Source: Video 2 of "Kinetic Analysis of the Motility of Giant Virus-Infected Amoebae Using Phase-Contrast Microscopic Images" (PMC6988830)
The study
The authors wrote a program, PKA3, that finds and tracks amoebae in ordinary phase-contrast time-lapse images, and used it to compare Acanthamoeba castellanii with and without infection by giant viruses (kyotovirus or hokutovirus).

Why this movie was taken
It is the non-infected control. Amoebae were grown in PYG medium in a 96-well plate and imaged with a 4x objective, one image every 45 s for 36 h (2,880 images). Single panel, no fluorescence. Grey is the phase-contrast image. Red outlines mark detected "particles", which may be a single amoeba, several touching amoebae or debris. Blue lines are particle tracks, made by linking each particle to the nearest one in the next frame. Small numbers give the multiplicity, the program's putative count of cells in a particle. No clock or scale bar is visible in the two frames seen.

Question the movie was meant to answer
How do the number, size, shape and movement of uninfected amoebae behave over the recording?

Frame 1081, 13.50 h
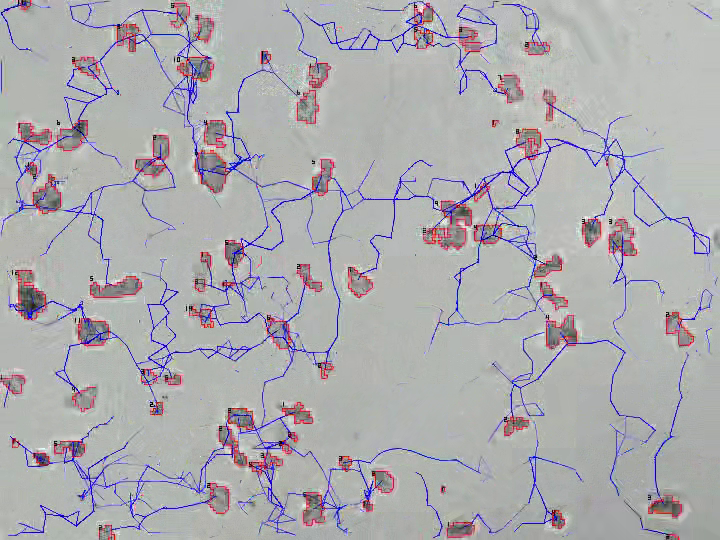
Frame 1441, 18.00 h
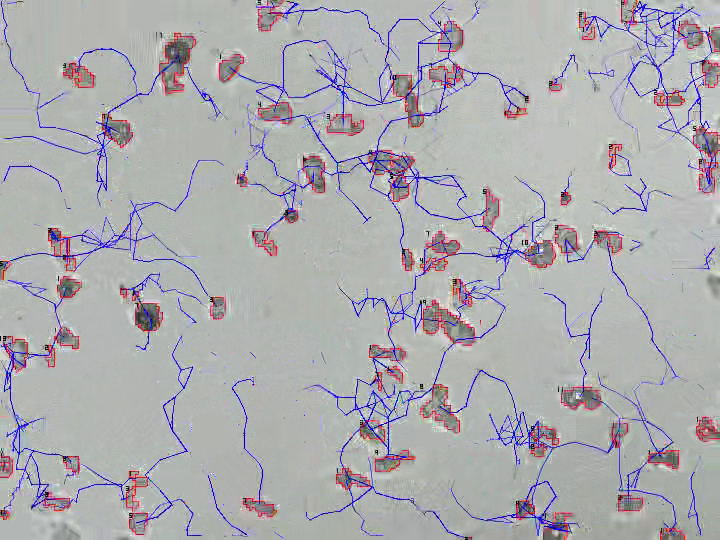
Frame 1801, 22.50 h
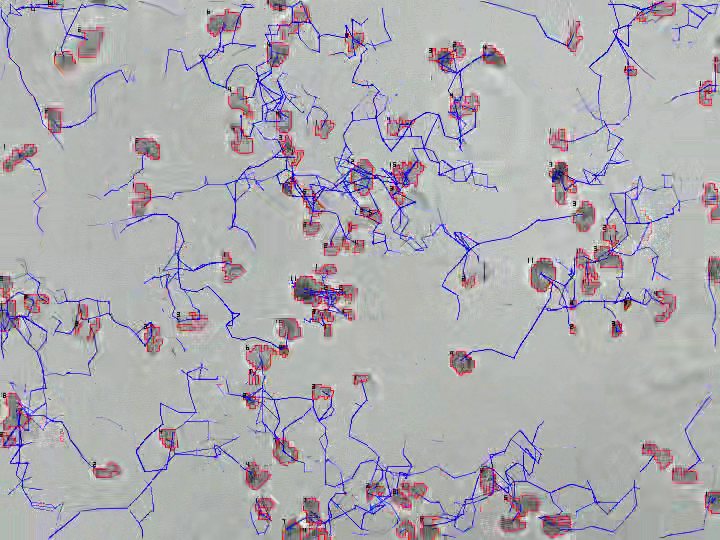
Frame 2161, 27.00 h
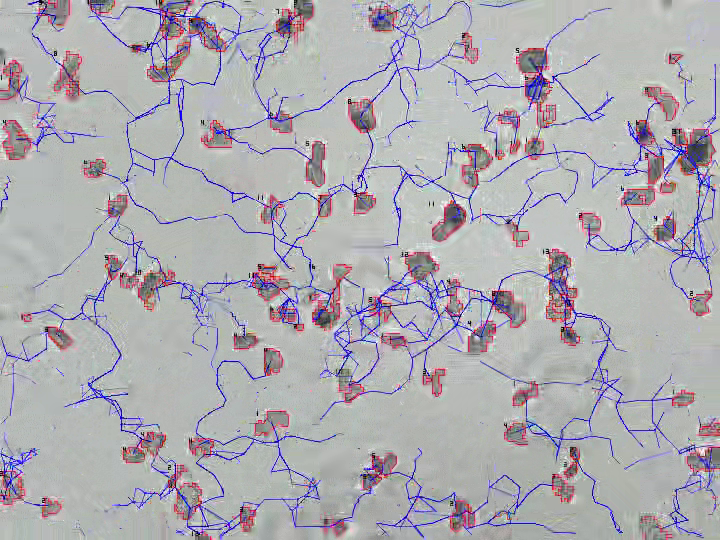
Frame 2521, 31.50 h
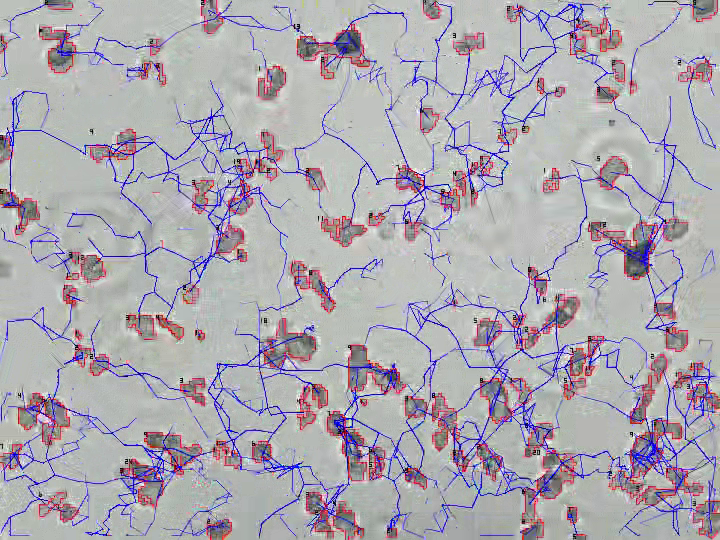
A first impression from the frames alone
Large concentric halos become common from about 13 h: a possible hidden amoeba population above the floor. From about 13.4 h, broad, faint, ring-like halos several body widths across appear over cell-free floor. They differ in place between frames and recur to the end, but are not evident in the first 12 h sheets. My notes did not cover them. They look like diffraction from objects well out of the focal plane. They are not fixed optical dirt, because they change position and arrive late, as the floor population grows. Inference: some amoebae may float or crawl at the air-liquid interface, where free-living amoebae are known to be able to attach. If so, floor counts underestimate growth, and exchange between the two layers could cause part of the sharp number swings. Condensation droplets, bubbles or debris are real alternatives.

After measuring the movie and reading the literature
Out-of-focus wanderers on a layer above amoebae
In one dish of uninfected amoebae, faint bullseye rings appear after about 13 hours, wander separately and all shrink together, as expected if a few cells were moving on the slowly sinking liquid surface far above the focused floor, though this source was not tested directly.

What the rings are has not been tested directly: there is no focal stack, no cell-free well and only one uninfected well, and no ring sharpens into a cell. What they do can be measured.

From about 12.9 h, faint bullseye rings cross the floor of the uninfected Acanthamoeba well. A detector found 2 in the first 12 h and 741 detections afterwards, up to a mean of 4.4 per frame. Ordinary-strength rings added to frames were recovered 30 of 30 times; fainter ones were often missed, so early faint rings are possible.

The rings share one size. In 115 frames after 18.7 h, 96% of 325 fitted radii fell within 4 px of a single line, shrinking 0.78 px per hour, and rings in the same frame differed by about one sampling step. I infer one plane, at least about half a millimetre from focus, that sinks. The surface of an evaporating 100 ul well is the natural candidate, although a changing meniscus could also rescale rings.

They also move separately. Of 43 tracks, 35 kept some direction from step to step, beyond what scrambled positions gave, and 16 of 44 travelled over 100 px net. About a quarter of the tracks could be false links. Evidence for passive drift exists too: a weak shared direction (cosine 0.17+/-0.07), a small mean upward motion, and a ring in the wider hokutovirus movie that stood nearly still for about 40 min. I therefore put living amoebae at the liquid surface at about 60% and passive surface objects at 22%.

No convincing rings occur in the kyotovirus movie (0 of 217 sampled frames) or the hokutovirus crop, but the ring in the wider hokutovirus movie and the single well per condition forbid a claim about infection.

The first reader saw the rings correctly and probably named the right source. The consequences are overstated: detected rings are a few percent of outlined floor objects at most, allowing for incomplete detection, and ring number does not mirror floor-count swings (r=-0.10, null SD 0.21). Speed could not be compared with floor cells.

The source text read never mentions the rings; its Figure 2D, the 22 h control, shows them. Other main figures do not; supplementary figure images could not be opened. Two related Acanthamoeba papers had no matching passage. Amoebae moving without a solid floor are a known kind of behaviour, so this is at most a new case.

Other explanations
1. Passive debris, dead cells or bubbles on the same surface: 22%. For: same plane and shrinkage, small shared drift, nearly still ring in S1. Against: 35/43 tracks persistent in separate directions, 16/44 travel >100 px net; scarce in infected wells, where debris should be no less.
2. Cells suspended at mixed depths: 5%. Against: 96% of radii within 4 px of one line; 5 outliers of 325 could be such cells.
3. Lid condensation: 3%. Against: long turning paths and shrinking size.
4. Dirt on optics or plate underside: <2%. Against: moving, late, shrinking.
5. Focus drift: <2%. Floor cells stay sharp while rings change.
6. Overlay or compression artefact: <1%. Rings are in the authors' Figure 2D and in overlay-free S1.
Remainder: unknown.

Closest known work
Nearest opened: the source, PMC6988830, whose Figure 2D displays the rings without comment. Also searched inside: PMC8552732 (same group, later PKA3) and PMC8398851 (Acanthamoeba time-lapse motility): no match for floating, out-of-focus, air-liquid/air-water or suspended cells. What is left as new: timing, common shrinking size and separate motion of the rings, and the inference of a moving surface layer. Not opened, search extract only: PMC3212573 and PMC3770602 (amoeboid cells crawl and swim in suspension), similar in movement without a solid floor, different in having no air surface; PMC12626805 (Acanthamoeba motility); PMC10100661 (PKA3 with several focus positions); PMC4630642 (depth from diffraction rings), method only. That protists can move under a surface film is recalled general knowledge, not found in print here.

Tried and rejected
First detector run gave no output, apparently over the time limit, replaced by a coarser grid. Floor-cell tracking for a speed comparison failed: steps crowd the 55 px gate and turning cosine is about 0. The same gate may bias halo speed. Template radii from a check (within-frame SD 0.0) were limited by a 3 px grid, and a check showed template outliers of 26-65 px; replaced by the free fit in a check. Exchange between layers: not supported. Movie S1 ring profile and meniscus calibration: not clean. Literature searches for amoebae at air-liquid interfaces: nothing direct. Supplementary figure images not viewable.

